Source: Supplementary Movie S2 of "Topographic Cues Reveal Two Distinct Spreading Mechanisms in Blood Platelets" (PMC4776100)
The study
The authors film isolated human platelets spreading on fibrinogen-coated PDMS, either smooth or carrying a square lattice of holes (2.8 µm wide, 1.1 µm apart, from a mould about 540 nm high). They follow cell area, outline and protrusions over time.

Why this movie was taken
It accompanies the basic comparison of the two substrates. The text cites Movies S1 and S2 together for a smooth and a structured example, so by order this should be the structured one; the caption does not say, and the frames show no substrate channel, so this is unsure. One platelet is shown in a single panel. Its plasma membrane is stained with CellMask DeepRed and displayed in inverted grayscale (darker means more dye). Thrombin was added to trigger spreading; imaging was at 37 °C. Images were recorded every 1.5 s; the printed clock (hh:mm:ss) runs from 00:00:00 to 00:23:48. Scale bar 5 µm.

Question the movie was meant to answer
How do the area and outline of a platelet change over time on this substrate?

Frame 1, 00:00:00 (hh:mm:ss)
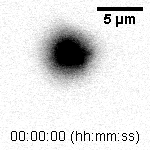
A human platelet is a cell fragment without a nucleus that turns from a floating body into a flat, adherent plug within minutes. From other work, thrombin cleaves PAR1 and PAR4 receptors, and the resulting calcium rise and Rho-family signalling drive contraction and actin assembly, while the resting microtubule ring coils inward and is partly depolymerised (PMC11285727, PMC6678703). In parallel, inside-out signalling switches integrin αIIbβ3 into its high-affinity state so that it grips fibrinogen. Actin then pushes out filopodia and lamellipodia, and the membrane they need comes from surface folds and the open canalicular system, an internal network continuous with the surface. The experiment asks how area and outline change as this machinery works on the coated PDMS, which may be patterned with holes here.

At this moment the platelet is still compact and has barely begun to spread. Its membrane dye is concentrated in a body only about 3 by 4 µm, with no thin sheet around it; the broad soft halo is probably out-of-focus light from a rounded cell standing above the substrate, so it should not be counted as spread area. One short, blunt point on one side breaks the outline and may be a first protrusion, which would suggest that activation has already started, though a single frame cannot establish that.

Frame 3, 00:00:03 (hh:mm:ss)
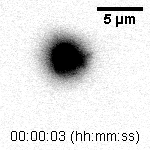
The platelet is probably still only loosely attached and is rocking or pivoting on the fibrinogen rather than spreading. In 3 s its body shifted by roughly half a micrometre and its outline went from oblong to a blunter, more triangular form, while no thin sheet appeared at its edge. A displacement of the whole body this fast fits Brownian jostling or residual flow acting on a cell with few integrin bonds; a slight tilt would also change the outline, so the somewhat broader body is not evidence of area gain.

The small point persists, which supports the earlier reading of a real protrusion. Its tip stayed nearly in place as the body moved away, and it now looks fainter and more distinct from the body. It may be an early filopodium whose tip is held by αIIbβ3 on fibrinogen, acting as a tether, but rotation of a free bump could look the same over two frames.

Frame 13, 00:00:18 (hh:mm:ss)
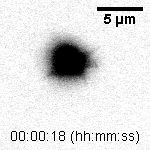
The platelet has started to put out finger-like protrusions and probably to settle onto the fibrinogen, though it is not yet spreading as a sheet. The original point held nearly the same place on the substrate while the body shifted and caught up with it, leaving only a corner. This supports an anchored tip over a free bump.

Below that corner, a faint new projection reaches about 1 µm beyond the body. Only diffuse haze was there 3 s earlier, so it may have swung down into focus as well as grown. It is probably an early filopodium, an actin bundle pushing out membrane; a fainter spike may flank it. The opposite lower edge is also sharpening into a corner, perhaps a second contact site.

The halo has tightened, consistent with the body sinking toward the surface, although a focus change would do the same. The dense body remains roughly 4 by 3.5 µm, so the outline has changed before the area.

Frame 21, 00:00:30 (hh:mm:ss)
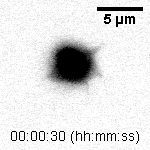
The platelet is now in a filopodial phase: it sends out several thin spikes in different directions before any sheet forms. The faint flanking spike noted earlier has lengthened to reach about 1 µm beyond the body, and a new, fainter one has appeared on the lower edge. Such spikes are probably bundles of actin growing at their tips, which let a small cell probe for fibrinogen over a wider area.

Not every spike looks anchored. The filopodium seen at 18 s, if it is the same one, was briefly lost at 21 s and has swept about 1.3 µm sideways as the body moved roughly half a micrometre, so its tip is probably free or weakly bound. The opposite lower corner instead stayed nearly in place while the body drew away, leaving a paler wedge, which supports a contact site there, perhaps held by αIIbβ3.

The dense body is rounder but still just under 4 µm across, so there is no clear gain in area. The platelet still shifts as a whole, but it has moved about 0.9 µm in one direction since 3 s. Such a steady drift fits pulling on early contacts, or settling under residual flow, better than random jostling.

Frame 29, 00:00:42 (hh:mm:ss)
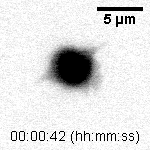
The platelet is still in its filopodial phase, now with longer spikes on opposite sides and perhaps a first web of membrane between two of them. The lower corner read earlier as a contact site has grown into a thin spike about 1 µm past its former edge, mostly in the first half of these 12 s. That rate, roughly 0.1 µm/s, is plausible for actin assembly at a filopodium tip, although stretching of an attached membrane tether could add to it.

The spike on the opposite upper side kept its tip nearly in place while the body drifted about 0.35 µm away, which suggests the tip has gripped the fibrinogen, probably through αIIbβ3.

The free-looking spike swept further toward the lower edge and lost its point, leaving a pale, blurred skirt there. This may be an early lamellipodium filling between protrusions, or a spike blurred by movement out of focus. The dense body stays near 4 µm and the whole outline still encloses about 25 µm², no more than at 36 s, so spreading proper is not yet established.

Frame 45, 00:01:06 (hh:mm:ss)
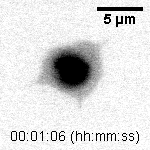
The platelet has begun true spreading: it now pushes out a thin sheet of membrane, a lamellipodium, that fills in between its filopodia. From other work, thrombin promotes this switch on fibrinogen, where unstimulated platelets often spread only partly (PMC7281675), and Rac activating Arp2/3 builds branched actin instead of bundles. Pale webs first widened beside the spikes, and by about 1 min they joined into a nearly continuous skirt. The outline went from roughly 6 by 5 to 7 by 6 µm, a gain of about a quarter in area that began near 48 s. The persistence and growth of the skirt support the earlier lamellipodium reading over motion blur.

The sheet advanced about 0.5 µm beside the two opposite spikes. These kept their lines while the side one lengthened slightly, so they probably serve as αIIbβ3-anchored supports. It advanced furthest, about 1 µm, around a third spike on the lower edge. That spike lengthened but slid sideways by more than half a micrometre, so its tip is not yet fixed.

The dense body now drifts only about 0.3 µm in 24 s, which suggests firmer attachment, and it has shrunk slightly. Its membrane and contents are probably moving into the sheet as the cell flattens.

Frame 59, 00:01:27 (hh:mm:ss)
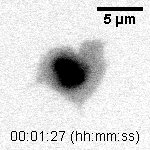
The platelet keeps spreading, but unevenly: its lamellipodium advances around most of the outline while pulling back at one spot on the upper edge. There, the web between the upper lobe and the rest of the sheet withdrew by about 0.7 µm, nearly all within the first 12 s, leaving a notch that has persisted. This membrane was probably weakly attached, so tension or local loss of actin support could draw it in. The dense body also moved about 0.4 µm away from the upper lobe in these 21 s, which may have helped to pull on it. A hole beneath could also deny it adhesion, but no lattice is visible to test that.

Elsewhere the sheet gained most at the base of the lower spike, 0.4–0.6 µm, and about 0.4 µm at the upper lobe and the side corner. The flank between the upper lobe and the lower spike moved out only 0.2–0.3 µm. The upper lobe broadened and nearly engulfed its guiding filopodium. The lower spike lengthened while its base filled with sheet, and it no longer slides sideways, so it has probably now gripped the fibrinogen.

The dense body has shrunk further and become angular, consistent with continued flattening and pull from several anchored sides.

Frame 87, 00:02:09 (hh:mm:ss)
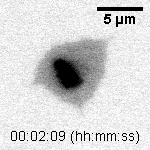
The platelet has closed the notch in its upper edge and now spreads mainly by filling gaps between anchored points. Sheet advanced about 0.6 µm into the notch in the first 9 s, near 0.07 µm/s, a pace compatible with branched actin growth, then straightened the edge more slowly. So the earlier withdrawal was reversible. A hole under the notch now looks less likely as its cause, although membrane could bridge one.

The overall span grew only slightly, yet the filling raised the area by about a seventh. Besides the notch, the flank between the side corner and the lower spike moved out 0.3–0.4 µm, whereas the flank between the upper lobe and lower spike flattened rather than advanced. Straight edges between corners suggest a sheet under tension, held at probable αIIbβ3 contacts. A fine spike emerged again from the upper corner, so filopodia and lamellipodium still work together.

The dense body narrowed from about 3 to 2 µm, mostly on the side facing the upper lobe, while its opposite side stayed put. Membrane and contents are probably flowing preferentially into this expanding sector.

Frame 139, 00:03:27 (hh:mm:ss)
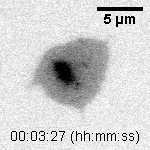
The platelet is now flattening more than it is widening: its thick centre empties while the sheet fills out between corners that hold their places. The dense body shortened from about 3.5 to 3 µm and narrowed to roughly 1.5 µm. It thinned gradually at first, then faster in the last 15 s, when its lower end broke up and left a small remnant. Judged against the dye in the sheet, the thick region lost over a third of its area, so this is more than bleaching. Its upper end stayed put, so this is local thinning rather than drift. Granules and open canalicular membrane are probably clustered in what remains, and a faint patch left in the sheet beside it may be similar material.

The sheet advanced 0.3–0.5 µm on both flanks of the lower corner, making them convex, so actin push there probably now exceeds edge tension. The upper edge pushed out by a similar amount next to the upper lobe but stayed still in its middle, which became slightly concave, suggesting weaker adhesion or less protrusion at that stretch. A filopodium extended roughly half a micrometre from the side corner, while the upper corner's spike was largely absorbed or retracted. Protrusion therefore continues, but area gain has slowed to about half its earlier rate.

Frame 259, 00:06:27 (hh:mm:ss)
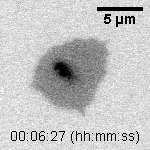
The platelet makes its last clear gain in area and then nearly reaches its plateau. The spread area rose by about a tenth, from roughly 43 to 47 µm², with three quarters of that in the first minute. Almost all of it came from one sector: the flank between the side and lower corners advanced about 0.5 µm and the lower corner about 0.4 µm, while the side corner's filopodium shortened. The flank between the upper lobe and lower corner drew in by about 0.2 µm near the lower corner, and the rest of the edge hardly moved, with the upper edge still slightly concave. The upper corner rounded off late, leaving a fine spike, and the lower spike persisted. This suggests that actin push now roughly matches membrane tension and probably myosin pull, with persistent αIIbβ3 contacts holding the corners.

The dense body shrank to roughly 2.5 by 1.2 µm as its lower remnant and the nearby faint patch dispersed. Compared with the sheet, its excess dye stopped falling by about 4:00, so central emptying has ended for now and the later apparent shrinkage is mostly bleaching. What remains is probably compacted granules and internal membrane. No lattice-like pattern appears in the sheet.

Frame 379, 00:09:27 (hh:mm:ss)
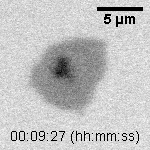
The platelet holds its plateau in area while its thick centre rearranges. The dense body first drew out a short tail into the neighbouring sheet, then narrowed. By about 9 min it had resolved into two clumps plus the tail, which suggests several packets of granules or canalicular membrane rather than one solid mass. The total dye above the sheet level barely changed, so this is mainly redistribution: the packets may be loosening as the cortex and cytoskeleton around them thin, with little sign that their membrane is merging into the surface. The sharp fading in the last 30 s coincides with a softer cell edge, so it is probably defocus, not emptying.

At the edge, the sheet refilled the upper corner up to its spike within about 30 s and later bulged roughly 0.4 µm just above the side corner. The concave stretch of the upper edge also moved out about 0.2 µm by 7:00 and mostly kept that gain, so whatever held it back was not permanent. All three corners stayed nearly in place, supporting long-lived anchorage, while actin push and retraction between them remain almost balanced.

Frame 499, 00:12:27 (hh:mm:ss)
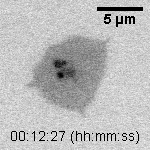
The platelet keeps its spread area, while the remains of its thick centre separate into at least three packets. The dense material was sharp again by 9:57, so the fading noted at 9:27 was mostly defocus, not emptying. A compact lower packet then stayed nearly in place and stayed intense. A bridge still joined the upper packet to the one beside the compact packet, but it thinned after about 11:30 and was gone by 12:27. The packet at its far end paled only slightly, and the packets' total dye relative to the sheet stayed almost constant. Granule clusters or canalicular membrane are therefore probably being moved apart within the cell rather than lost to the surface.

The side corner sent out a thin spike between about 9:20 and 10:00. Its tip advanced roughly 0.6 µm, beyond anything the sheet there had covered in the preceding minutes, so this is probably renewed filopodial growth rather than only a strand left by retreating membrane. About half of that length remained at 12:27, with the sheet slightly drawn in around it. The upper and lower corners also carry fine spikes, and late on the upper edge bulged by 0.2–0.3 µm, so local push and retraction still roughly cancel.

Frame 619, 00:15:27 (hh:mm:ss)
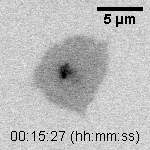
The platelet now gathers its remaining packets into one cluster while the sheet around them stays spread. Over the first 90 s the upper packet moved roughly 0.5 µm toward the compact lower one until they touched, and they stayed together afterwards. The joined mass also ended slightly nearer the cell centre. So the separation noted at 12:27 was temporary. The region well above sheet level shrank by about a fifth while its peak rose, and the total dye fell only by about a tenth, which fits packing more than loss.

From other work, activated platelets centralise their organelles, which has been attributed to contraction of the microtubule coil (PMC6678703) and to the thin periphery or links with the canalicular system (PMC8131365). Actomyosin pulling is also possible, and shrinkage of a connecting canalicular membrane could close the gap too; this dye cannot show whether the packets fused. The fainter side packet stayed beside the cluster and did not clearly lose dye relative to the sheet.

At the edge, the side corner drew in by about 0.4 µm and lost most of its spike, while the lower corner's point lengthened by 0.2–0.3 µm. The flank below the upper corner moved out by less than 0.2 µm. Edge remodelling continues without area gain.

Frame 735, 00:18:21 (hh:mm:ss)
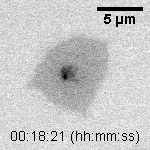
The platelet stays on its plateau and keeps testing its edge around lasting corner sites, most clearly at the side corner. A short spike stood there at 15:54, and then the sheet drew back slightly and the corner stayed blunt from about 16:10 to 17:25. Between 17:30 and 17:50 it pushed out again: the sheet advanced roughly 0.5 µm and a fine spike about as far, ending beyond the tip of 15:54. The spike stood on a narrow base at 18:09, and sheet had broadened that base into a point by 18:21. The protrusion always points along the same line, although its tip does not stop at the same distance. This supports a lasting αIIbβ3 contact or short adherent strand that guides repeated advance from one place. The flank above this corner straightened, so the gain at the point is partly offset and total area hardly changes.

The central packets remain one cluster, now rounder and a little under 2 µm across, with only a small shift toward the cell centre and no loss of dye relative to the sheet. Contractile gathering probably now holds these granules or canalicular membranes together without compacting them further. From about 16:54 to 17:48 stained material, probably other platelets or fragments, drifted past out of focus; it passed near the upper side without attaching.

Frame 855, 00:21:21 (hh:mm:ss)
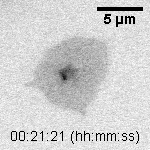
The platelet holds its spread area while a second stained body, probably another platelet, lingers at its edge, crosses over it and leaves without sticking. That body came in by about 18:45 and hovered within 2–3 µm of the lower corner from about 19:09 to 19:45, moving in and out of focus. At 19:36 its haze reached the corner's spike, so a brief tether is possible but not shown. From 19:48 to 20:03 it passed over the sheet, deepening the dye first in the lower half, then over the central cluster, then toward the side corner, and it was gone past that corner by 20:21. The darkening was therefore overlap, not membrane gain. In other work, activated platelets link through fibrinogen bridging αIIbβ3; here more than half a minute of proximity did not produce lasting attachment, so the visitor was probably weakly activated or never truly touched.

At the side corner, sheet again withdrew by 19:06 and began to advance at about 19:33, before the visitor crossed. By 20:20–20:36 the spike had grown about 0.8 µm, then lost about half of that by 21:21. This supports recurrent protrusion along one line from a lasting site. The lower corner also narrowed to a short spike, while the upper corner rounded off.

The central cluster stayed in place but became angular. Its dye relative to the sheet did not change, so the overall paling is bleaching rather than release.

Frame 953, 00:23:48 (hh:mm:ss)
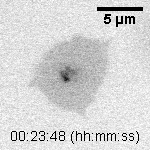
The platelet ends the movie on its plateau, still exchanging spikes for sheet at its three corners without clear area gain. At the upper corner a fine spike re-emerged within about 24 s, reached its greatest length, about 0.4 µm longer, at 22:18–22:42, and then shortened as sheet filled its base into a broader point. At the side corner the sheet drew back about 0.3 µm by 21:48–22:06 and the spike faded; a point then re-formed, ending within about 0.2 µm of the tip seen at 21:21. The site itself therefore persists. Balanced actin push and retraction around lasting αIIbβ3 contacts remains the likeliest reading.

The central packets stay clustered, with only a slight shift of the compact one toward the lower corner. The paler part now curves around beside it but remains attached, and the cluster keeps its dye relative to the sheet, so it is not dispersing.

Overall, this platelet gained most of its area in the first few minutes, then held a cornered outline roughly 9 by 8 µm and close to 48 µm². No lattice imprint appears in its membrane, but that is not decisive: in the companion movies where holes are displayed, platelets lying across them show no imprint in this dye either. One of those keeps indentations over holes and the other becomes almost as smooth-edged as this one, so these frames cannot settle which substrate it lay on.

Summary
A thrombin-activated platelet turns from a compact body into a thin adherent sheet by pushing its membrane out with actin, gripping fibrinogen (probably through αIIbβ3) and drawing membrane from its folds and internal canals. Only the membrane is labelled, so the molecular steps are known from other work. Here the cell first shifted loosely, drifting over a micrometre in one direction. By 18–42 s it had extended thin spikes, and some of their tips held still. From about 0:48 to 1:06 a lamellipodium filled in between the spikes, while the thick centre shrank as the cell flattened. A notch opened in one edge by 1:18 and closed between 1:27 and 2:09. Area gain slowed by 3:27 and was nearly over by 6:27. Afterwards three corners kept their places while their spikes and sheet came and went, so protrusion and retraction nearly balanced. The centre stopped emptying at about 4:00. Its remaining dense material, probably granules or canalicular membrane, had split into packets by 12:27, and two of these had rejoined by about 14:00. They stayed clustered until the end at 23:48. A second stained body hovered at the lower corner and crossed the sheet between about 19:09 and 20:15 without attaching.

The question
The movie answers partly. The outline encloses about 25 µm² at 0:42, when it still includes out-of-focus light, then rises quickly to about 40 µm² at 2:09 and 43 µm² at 3:27. It levels off at about 47 µm² at 6:27, 49 µm² at 12:27 and 48 µm² at 23:48, so the late differences are within the uncertainty of the soft edge. Area before about 0:48 cannot be read reliably, because the halo shrinks as the cell settles. The outline changes from compact (0:00) to spiked (0:42) to a three-cornered sheet (3:27), which persists with local fluctuations. The movie does not establish what this substrate contributes. No lattice is visible, but platelets on displayed holes in the companion movies show no imprint in this dye either. Of those, one keeps indentations over holes and one becomes as smooth-edged as this cell. The paired example, Movie S1, is far more lobed than this one, so the order of the movies is weak evidence that this is the structured case. Single platelets cannot show an effect of holes.

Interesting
1. All three final corners trace back to early spikes. The upper and side spikes at 0:42 point within about 2° of the final corners, and the lower spike, which first slid sideways, lies within a few degrees by 1:06. Early filopodia may therefore set the final shape. I am fairly sure of the match, less of the cause. Tracking tips in many platelets with labelled integrin or talin, or inhibiting formins, would test it.

2. The packets separated by 12:27, then regathered by about 14:00, while their total dye relative to the sheet changed little. This looks like movement inside the cell rather than release. Contractile pulling is plausible, but shrinkage of connecting membrane is not excluded. The movement is clear; the packets' identity is not. Granule labels such as P-selectin or a dense-granule dye, combined with myosin II inhibition, would separate these explanations.

3. The side corner repeatedly withdrew and pushed out again, reaching its furthest at about 10:00, 17:50 and 20:20–20:36. It pointed along the same line each time, although its tip ranged over about 0.8 µm. A lasting adhesion may guide recurrent actin-driven advance. I am fairly sure of the repetition, unsure of the mechanism. Kymographs with actin and adhesion markers, with and without Arp2/3 inhibition, would test it.

